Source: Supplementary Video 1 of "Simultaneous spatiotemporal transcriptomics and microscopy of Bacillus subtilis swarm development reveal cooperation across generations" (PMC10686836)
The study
The authors follow swarms of the bacterium Bacillus subtilis on soft agar, combining microscopy with a robotic arm that picks up cells at chosen places and times for RNA sequencing, and also measure metabolites in the agar.

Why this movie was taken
It documents swarm development at whole-plate scale. Three plates are shown side by side, labelled Replicate 1, 2 and 3, all "NCIB 3610 WT" (Methods: a naturally competent comI Q12L derivative). In the standard assay, about 3,000–5,000 cells are spotted (about 1 mm) on 0.5% agar in LB and kept humid at 30 °C. Top view, greyscale, no fluorescent marker; per the caption, the swarm is slightly brighter than bare agar. Mirrored SARSTEDT lettering belongs to the dish. The printed clock runs from 0.00 to 7.08 h, about 2.5 min per distinct frame (inferred); whether 0 h is inoculation is not stated. Scale bar labelled 5 mm, though this seems inconsistent with the 9 cm dishes in Methods.

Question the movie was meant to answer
How does the area covered by bacteria change over time, with what shape, and how alike are the three replicates?

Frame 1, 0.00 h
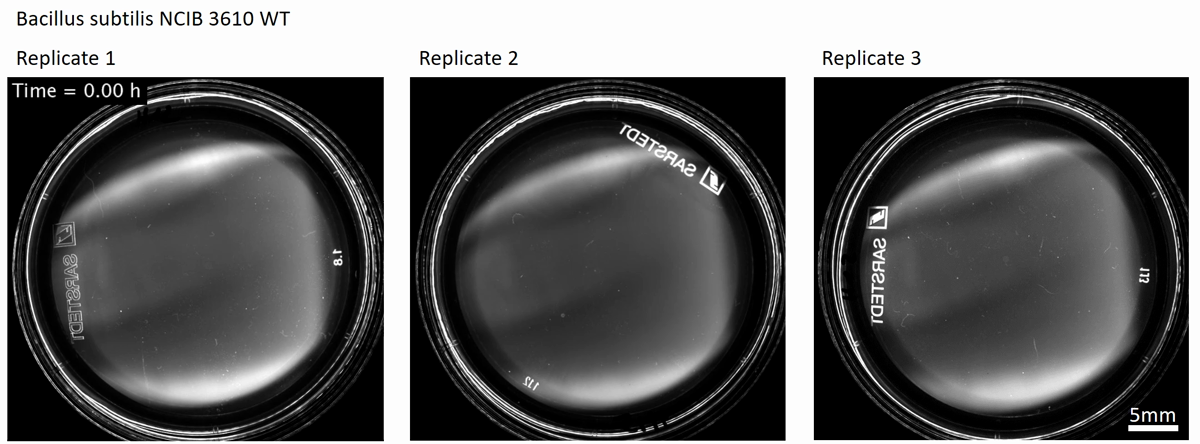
Swarming in *Bacillus subtilis* is collective travel over a wet surface: rod-shaped cells, driven by rotating flagella, move in rafts through a thin liquid film that they help create. In earlier work on NCIB 3610, swarming needed the secreted lipopeptide surfactin, which lowers surface tension so the film can spread [PMC4616241]. It also needed extra flagella, made when the regulator SwrA accumulates after surface contact [PMC12826050]. A non-motile lag comes first, and its length depends on cell density. Soft 0.5% agar supplies water and LB nutrients, so growth and motility together can push the colony outward while older regions thicken and deplete their food. The movie tests how fast, in what shape and how reproducibly this genotype covers a plate.

At 0.00 h no swarm has formed on any plate. The inoculum leaves at most a barely detectable disc, seen best at the centre of Replicates 1 and 3, with no advancing edge. This could be the first cells or only a trace of the dried drop. The broad bright bands, similar on all three, are illumination rather than bacteria. The population is probably in lag, if the clock starts near inoculation. A few thousand rods in a 1 mm spot would cover only a few percent of it, too sparse to scatter much light, so they would need roughly five or six doublings to form a continuous layer. Sparse cells and cells not yet swarming look the same here.

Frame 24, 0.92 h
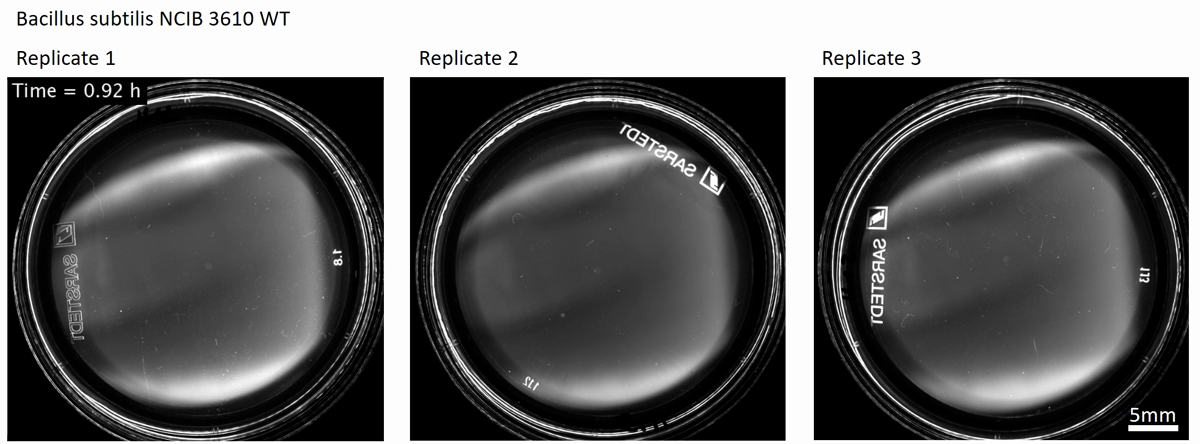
The founding populations are probably multiplying in place, still in the non-motile lag. On Replicate 1, a small faint disc near the plate centre becomes distinct from about 0.5 h and clearly brighter by 0.92 h, while its edge stays put. Its width is about 0.7 mm by the printed bar, or about 1.7 mm if the dish is 9 cm across, either of which could fit an inoculation spot. More rods per area scatter more light, so brightening without widening points to growth before dispersal, although drying or a change in the spot's liquid film could also contribute. The matching spot on Replicate 2 brightens too, more weakly. Replicate 3 shows a slight rise, but only in the last 15 min, because its panel repeats one still image until about 0.67 h. No plate shows an advancing front.

*B. subtilis* in LB at 30 °C would probably manage only two doublings or so in this time. If cells explain the discs, the clock probably began well after spotting, so my earlier guess that it starts near inoculation now looks weaker. Surfactin and flagella may be accumulating meanwhile, but neither is visible here.

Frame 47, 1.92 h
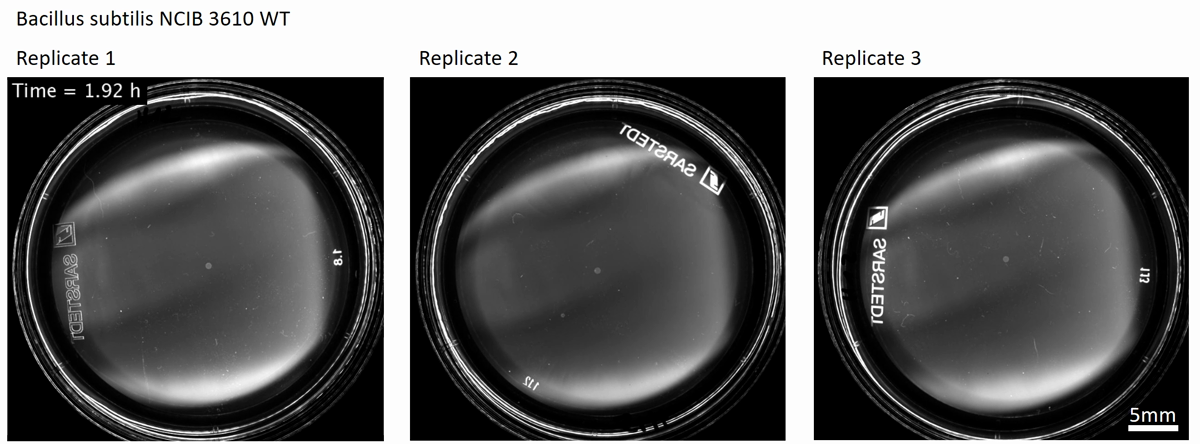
The founding populations are still multiplying inside their inoculation spots on all three plates, and swarming has not begun. The disc on Replicate 1 brightens steadily through the hour, and matching central discs are distinct on Replicates 2 and 3 by about 1.25 h, then brighten too. None of them widens detectably. On each plate the disc's contrast doubles about every 30 min, which is about the pace expected of *B. subtilis* in LB at 30 °C. This shared exponential course strengthens growth over drying as the explanation, and suggests the replicates are leaving lag at similar times. Two doublings in an hour would let rods fill gaps between cells and perhaps begin stacking before crossing the spot's edge.

Rising density probably also brings the switch to swarming closer. In other work, the secreted pheromone ComX acts through ComP and ComA to turn on surfactin synthesis, so crowded cells make more of the surfactant that lets the film spread [PMC4616241]. The stationary edges suggest that surfactant, flagella or fluid is still limiting, but the movie cannot say which.

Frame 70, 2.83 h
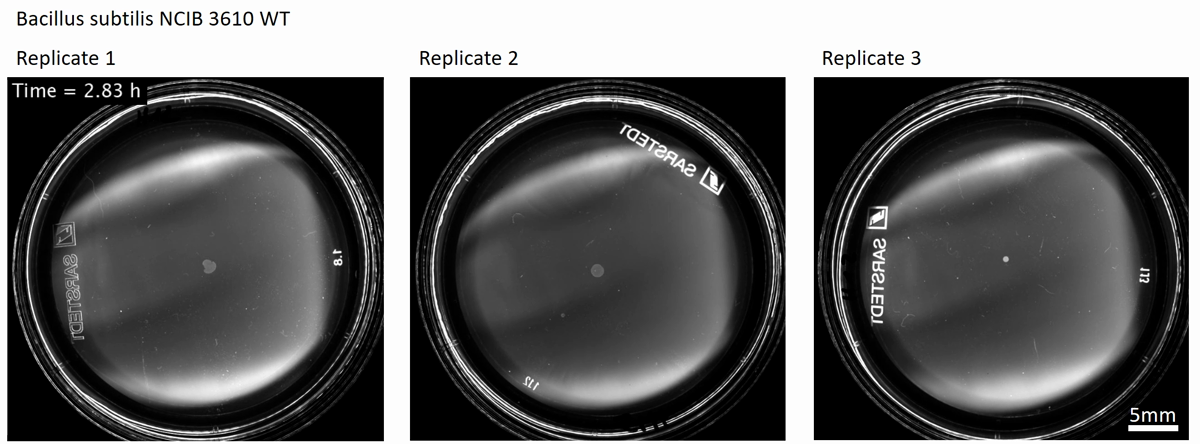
The swarm starts on Replicates 1 and 2 at the end of this interval, while Replicate 3 is still confined. Until 2.67 h the cells keep multiplying within all three spots, which brighten without clearly widening. By 2.83 h the populations on Replicates 1 and 2 have roughly doubled in width and become dimmer. That is about four times the area within 10 min, far more than division could supply in that time, so existing cells have been redistributed into a thinner layer.

Flagella-driven rafts are probably moving out in a surfactin-lubricated film, although surfactant-driven flow of the liquid could carry cells too. The abruptness suggests a threshold, such as enough surfactant or fluid to let the edge give way. Replicate 1 spreads as uneven lobes, as if its edge yielded at separate places, whereas Replicate 2 stays nearly round. Replicate 3, now compact and bright, probably sits just before this step, so onset differs by at least minutes.

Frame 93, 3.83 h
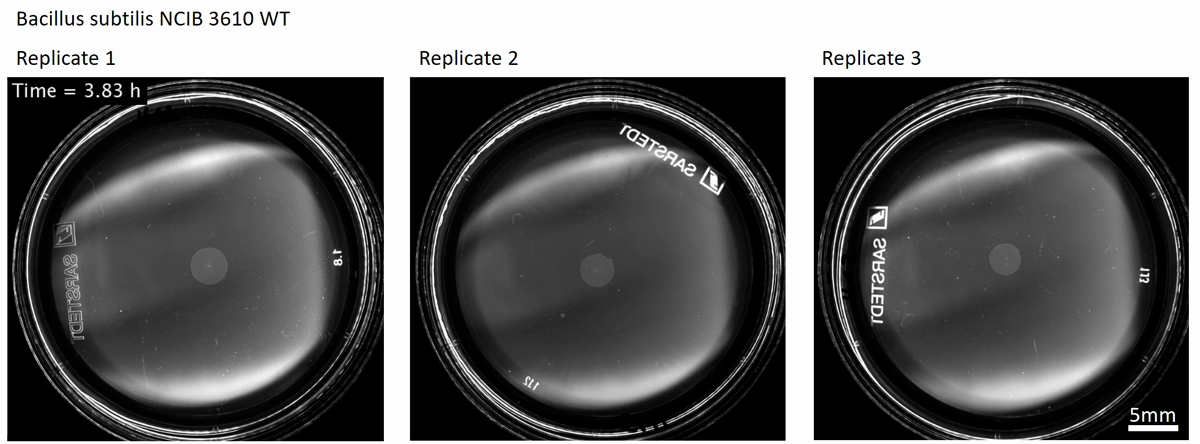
The swarms on all three plates are now expanding outward at a nearly steady front speed. Replicate 3 breaks out by 3.00 h, and its bright, compact population dims as cells spread into a thinner layer, as on the other two. Replicate 1's lobes merge into a nearly circular disc by 3.00 h, so its uneven start was transient. Cells probably fill gaps quickly inside a shared fluid film whose surface tension smooths the edge.

After that, Replicate 1 widens by similar increments every 10 min and roughly doubles its diameter by 3.83 h. Area therefore rises nearly fourfold in 50 min, and by a larger amount each time because a longer perimeter advances at constant speed. The layers keep thinning until about 3.5 h, then stop dimming while the discs go on widening. From then on, growth probably replenishes the layer as fast as rafts carry it outward, although brightness is not a calibrated cell count.

Replicate 3 stays slightly smaller but keeps similar pace, suggesting that the plates differ mainly in onset. Replicate 2's edge, smooth until now, starts to show small bulges at 3.83 h. A bright point at Replicate 1's centre probably marks cells left at the inoculation site.

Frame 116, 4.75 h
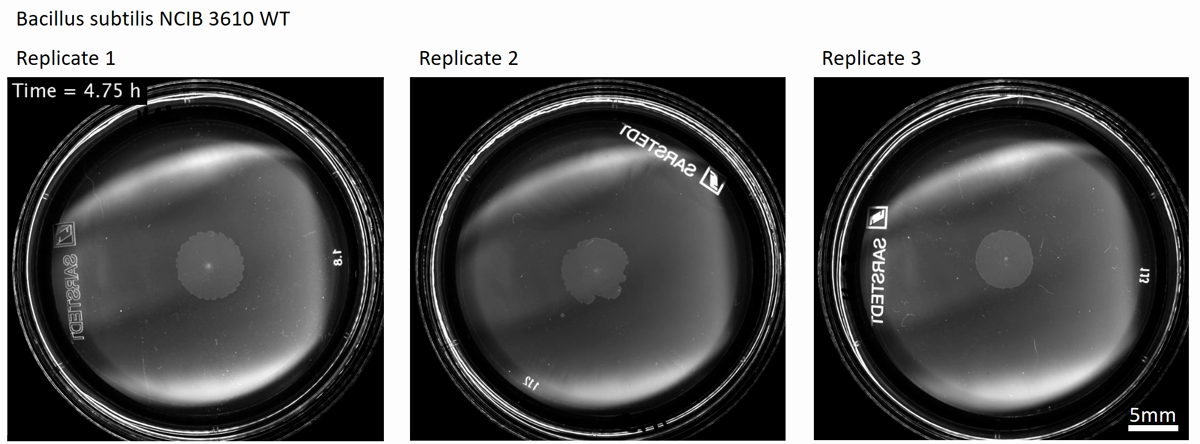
The swarms keep expanding, their fronts speed up, and they begin to break into lobes. Replicate 1 nearly doubles its diameter, so its area grows about 3.3-fold in 55 min, one doubling per 32 min. Replicates 2 and 3 grow at the same rate. Growth in LB could supply that many cells, which fits a layer whose brightness stays level. The front covers nearly twice as much ground per image at the end of the interval as at the start, so my constant speed held only for the first hour.

Replicate 1's edge becomes evenly scalloped from about 4.0 h. Replicate 2's bulges grow into broad, unequal lobes with a lagging notch, while Replicate 3 stays smoother and smaller. Small leads in the front are therefore amplified for now, and the plates differ in edge shape as well as onset. Surfactant gradients can make spreading films finger in this way; local differences in agar wetness or cell supply could add to it. Replicate 1's central point brightens and enlarges, probably as less mobile cells multiply and stack at the origin.

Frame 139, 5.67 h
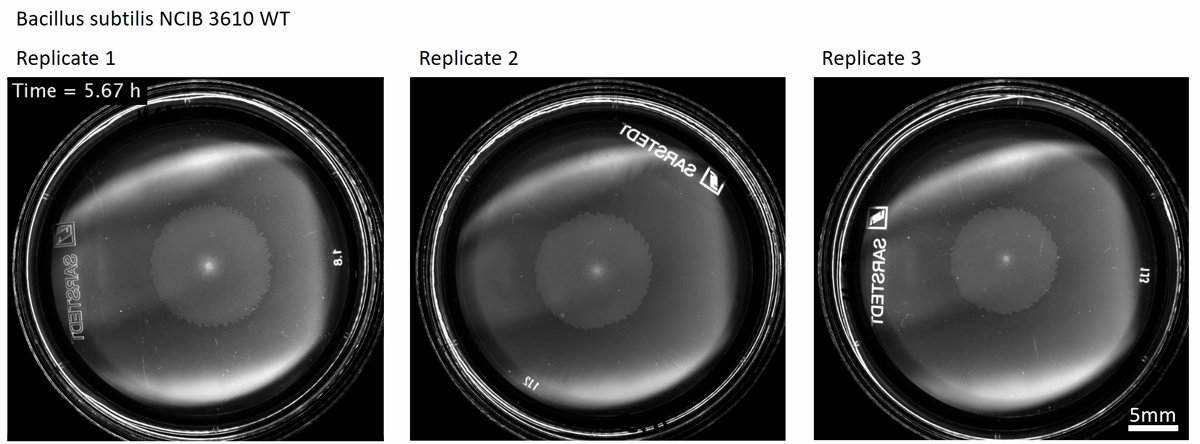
The three swarms keep expanding and become more alike in shape, so lobes in a front are not necessarily permanent. Replicate 2's notch fills by about 5.2 h, leaving a nearly round swarm almost as wide as Replicate 1, with Replicate 3 slightly behind. My earlier note made too much of small leads being amplified, since here lagging sectors catch up. Cells probably flow sideways from neighbouring lobes into gaps where surfactin already wets the agar.

The fronts accelerate throughout, Replicate 1's by about half, and its area grows about 3.1-fold. One doubling per 33 min could supply those cells at constant density, and the other plates match that rate. Area growth, rather than front speed, is what stays steady, as expected if cells across the swarm keep dividing. All three edges now carry small teeth that slant the same way round on every side of every plate. Their common sense points to a handed bias in how cells move at the front rather than to a tilted plate.

A bright centre stands out on all three plates and gains a grainy halo, widest on Replicate 1, clear on Replicate 2 and small on Replicate 3. Cells there probably multiply into several layers, although settling of less motile cells or early matrix production could contribute.

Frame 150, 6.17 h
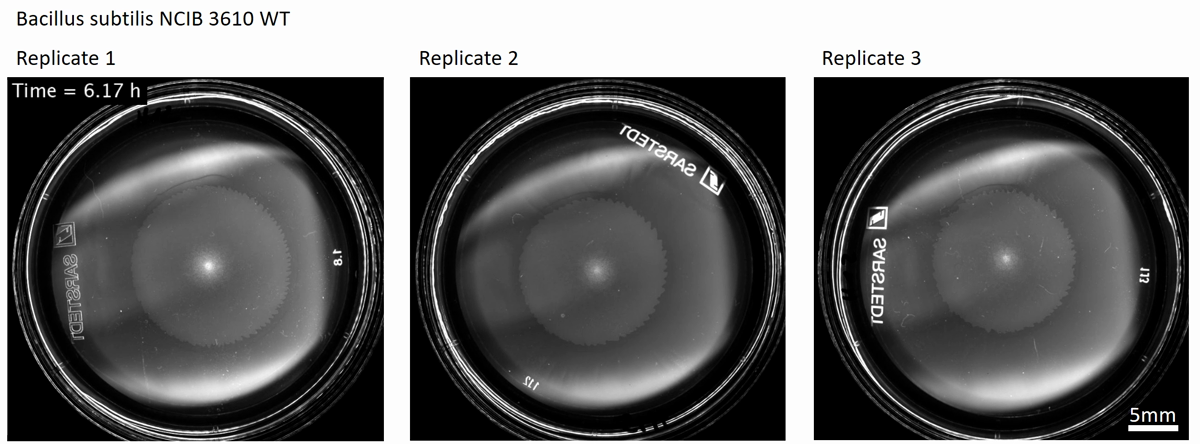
The swarms keep expanding, with fronts that still gain speed. Replicate 1 covers about a quarter more ground per image at the end of these 30 min than at the start, and its area rises about 1.7-fold. One doubling in roughly 38 min could supply those cells, slightly slower than before. The layer also brightens a little, so total cell number may be growing faster than area. Replicate 3 matches this pace. Replicate 2 gains about 1.6-fold, but its panel shows only five new images here against six on the others. Image for image its rate is the same.

A thin line now precedes the cell layer on all three plates, faint on Replicate 1 from about 5.8 h, clear from 5.92 h, and present on Replicates 2 and 3 by the end. It moves outward ahead of the cells. It is probably the leading edge of the surfactin-rich fluid film; in other work, a zone of surfactin spread from the mother colony minutes before migration began [PMC5296600]. It may have existed before, becoming visible only near the bright illumination band.

The slanted teeth persist as the front moves, so they are continually renewed. Behind them, the grainy central halo widens, most clearly on Replicate 1, consistent with cells stacking over a broader region.

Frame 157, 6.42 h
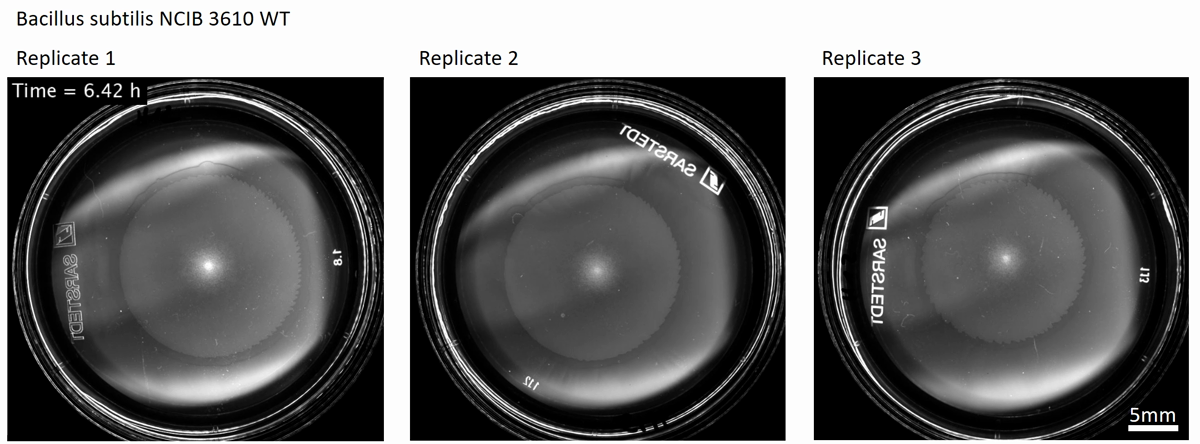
The three swarms keep expanding at one common pace, and their fronts still gain speed. Area rises about 1.3-fold on Replicates 1 and 3. Replicate 2 gains about 1.4-fold, but it shows four new images in this interval and they show three. Per image the plates agree, and one doubling in about 38 min could supply the cells at constant density. The small, stable differences in size therefore still trace back to onset.

As the fronts advance, the teeth flatten around part of the perimeter on Replicates 1 and 2 and persist mainly on one side, while Replicate 3 stays more fully toothed. My earlier view that teeth are continually renewed therefore does not hold everywhere. A wetter or more surfactant-rich film could smooth the front there, but the smoothed sectors do not clearly run faster. The remaining teeth keep their common slant.

The line ahead of the cells moves out with them on all three plates, at a small but slowly growing distance, which supports a fluid film running ahead. On Replicate 1 it carries a local bulge by 6.33 h, so the film's edge need not follow the shape of the cell front. The grainy central halos widen too, consistent with continued stacking.

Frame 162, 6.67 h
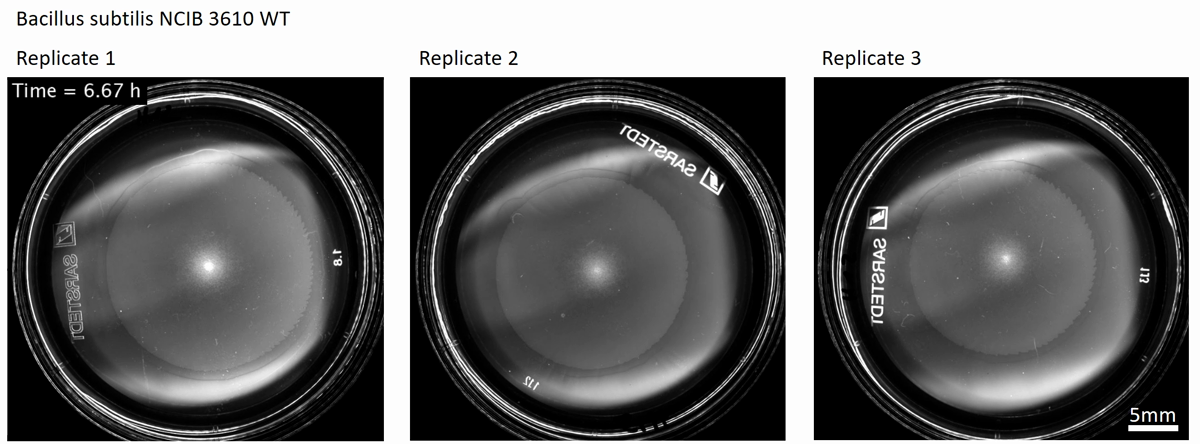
The swarms keep spreading at matched pace. Area rises about 1.3-fold on Replicates 1 and 3 over 15 min. Replicate 2 shows about 1.2-fold, but from only two new images, so its rate is about the same. Its edge is now nearly smooth, while Replicates 1 and 3 keep clear teeth on one side. A smooth and a toothed front therefore advance about equally fast, so the teeth seem to be a feature of the edge that does not set its speed.

The cells needed to cover the new area could come from one doubling in about 40 min on every plate, at constant density. Growth could still supply them. Because the fronts go on accelerating rather than settling to a fixed speed, cell supply may be what drives them, with film spreading and motility keeping up.

On Replicate 1, the line ahead of the cells can be followed along more of the perimeter, and the gap has widened slightly since it first became clear. The presumed surfactin-rich film therefore runs a little faster than the cells. The central halo stays dense and grainy, probably a stacked, less mobile population.

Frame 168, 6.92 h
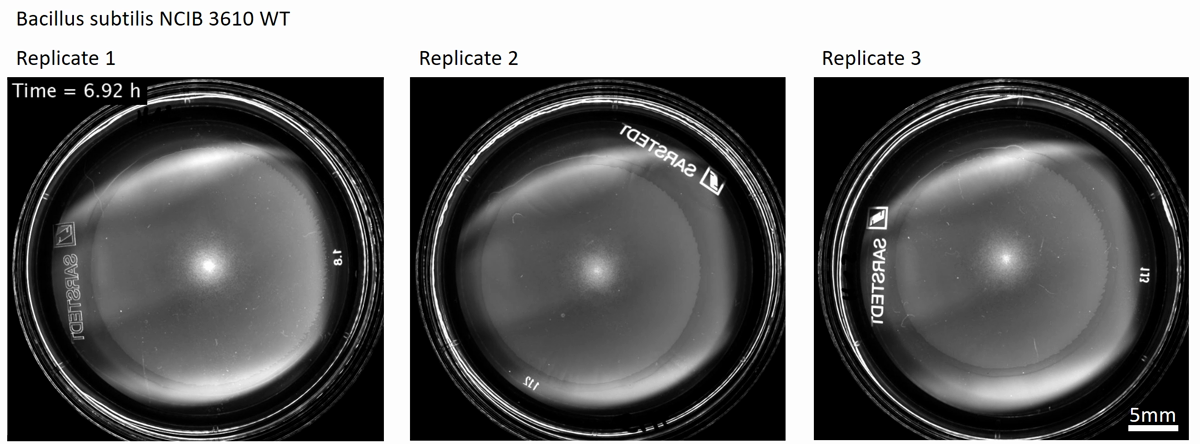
The three swarms keep expanding together, each gaining roughly 1.3-fold in area over 15 min. One doubling in about 40 min could supply the cells at constant density. The fronts are faster than in the previous interval, so there is still no sign that nutrients or fluid are slowing them. Replicate 2 remains slightly behind Replicate 1 and Replicate 3 a little further, by about the same delay as when they were small. The plates seem to follow one shared course that started at slightly different times.

On Replicate 1, cells near the dish wall keep advancing without obvious slowing, and teeth persist on that side. The line ahead of them becomes wavy, with its bulge still present, as it nears the agar's outer margin, and similar waves appear in the line on Replicate 2. If this line is the surfactin-rich film, its edge is probably being distorted by curved or unevenly wet agar near the wall. On the side of Replicate 1 nearest the margin the line fades from view by 6.92 h and the cells close in behind it, so the film has probably reached the wall there first.

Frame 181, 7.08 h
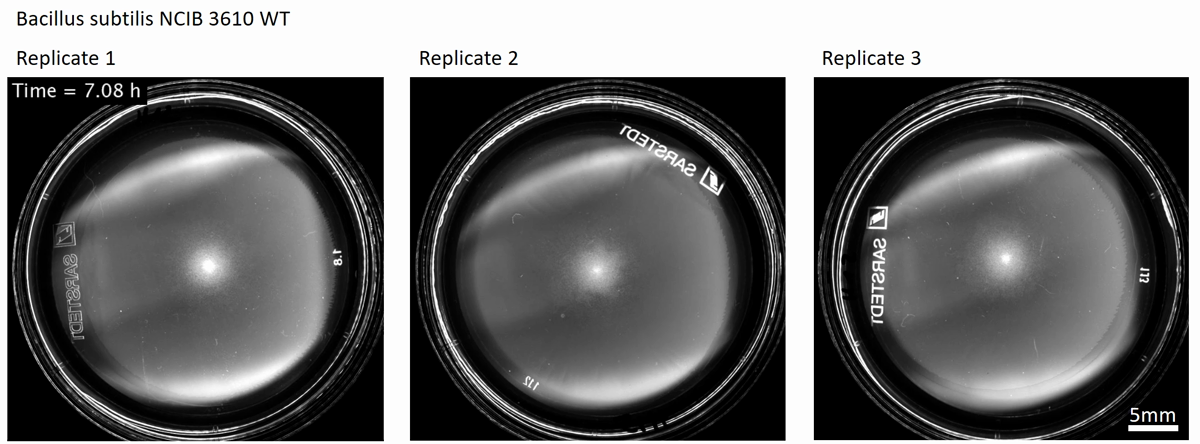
The swarms are now nearly filling their plates, and Replicate 2's edge reaches the brightly lit agar margin. Replicate 1 and the clock stop changing at 7.08 h, Replicate 3 stops about 10 min later, and only Replicate 2 runs on, for about 30 min in all since the last note. Over these unequal times Replicate 2's area rises about 1.6-fold and Replicate 3's about 1.35-fold. Both correspond to a doubling in about 45 min, slightly longer than before. Their fronts still do not slow, so any effect of nutrient loss or of the wall is small.

On Replicate 2, the wavy line ahead of the cells moves to the margin and disappears before the cells arrive, which supports a surfactin-rich film wetting the agar first. Fine teeth are again clear along its front, so the smoothing I described was temporary. Its central halo brightens and widens as cells probably keep stacking behind the motile layer.

Overall, the replicates share a lag, abrupt breakout and nearly circular, accelerating spread. They differ mainly by a few minutes in onset and in edge texture.

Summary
B. subtilis* rods swarm by multiplying into a dense population, then spreading with flagella through a thin film that surfactin probably lubricates. From 0 to about 2.7 h, the cells stay inside their inoculation spots. Faint central discs brighten without widening, doubling in contrast about every 30 min on all three plates, which suggests growth during a non-motile lag. Between about 2.75 and 3.0 h each population breaks out, Replicate 1 first and Replicate 3 last, and dims as existing cells thin into a layer. Thinning ends by about 3.5 h. The swarms then grow as nearly circular discs of roughly constant brightness, with a steady front only for the first hour. After that the front accelerates continuously, and on Replicate 1 it ends about six times faster than it began. Lobes and notches form and heal, while fine teeth come and go. From about 5.8–6.2 h a line, probably the surfactin-rich film's edge, becomes visible ahead of the cells on all three plates. A bright, grainy centre widens, probably as cells stack. By the end the swarms nearly fill the agar.

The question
The movie answers clearly for timing, shape and reproducibility, and partly for absolute area. No spreading occurs early; compact spots break out around 2.83 h, and the swarms then widen as near-circles (5.67 and 6.42 h). After the breakout, area doubles in about 32 min from 3.8 to 5.7 h, slowing to 36–43 min by 6–7 h. The replicates share this course closely: Replicate 2 trails Replicate 1 by about 5–8 min and Replicate 3 by about 11–13 min from 4 h onward. Shifting the curves by those delays nearly superimposes them, and edge texture is the main other difference. Absolute areas are unsafe because the scale bar is doubtful. The panels are also not fully synchronous: Replicate 3 repeats one image until about 0.67 h, and at 7.08 h Replicate 1 stops first, then Replicate 3, while Replicate 2 continues.

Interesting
First, the swarm's area doubles almost as fast as the spot's brightness did before breakout, at nearly constant layer brightness. This suggests that front speed follows cell supply, with cells dividing across the whole swarm. Growth confined to the edge would give a constant speed, as other work reports for *B. subtilis* swarms [PMC5296600]. Confidence is moderate, because brightness is not a calibrated cell count. Measuring front speed and cells per area while varying nutrients or slowing division would test it.

Second, the line ahead of the cells appears on all three plates, draws slowly further ahead, and reaches the margin first on Replicate 2 and probably on Replicate 1. It is probably a surfactant-wetted film prepared in advance. Confidence is moderate for a fluid edge, low for surfactin. Mass spectrometry across the line and a surfactin mutant, with and without added surfactin, would test it.

Third, the teeth slant in the same rotational sense around the whole perimeter of all three plates (5.67 h). A shared tilt or drying gradient would not do this, so a handed bias in cell movement is likelier; *E. coli* colonies show a handed pinwheel pattern, though through growth [PMC8561393]. Confidence is moderate for handedness, low for its cause. Teeth last longest on the same side of every plate (6.42 h), which lighting or drying could explain. Rotating plates and tracking labelled cells at the front, including in mutants with altered flagella, would separate these.

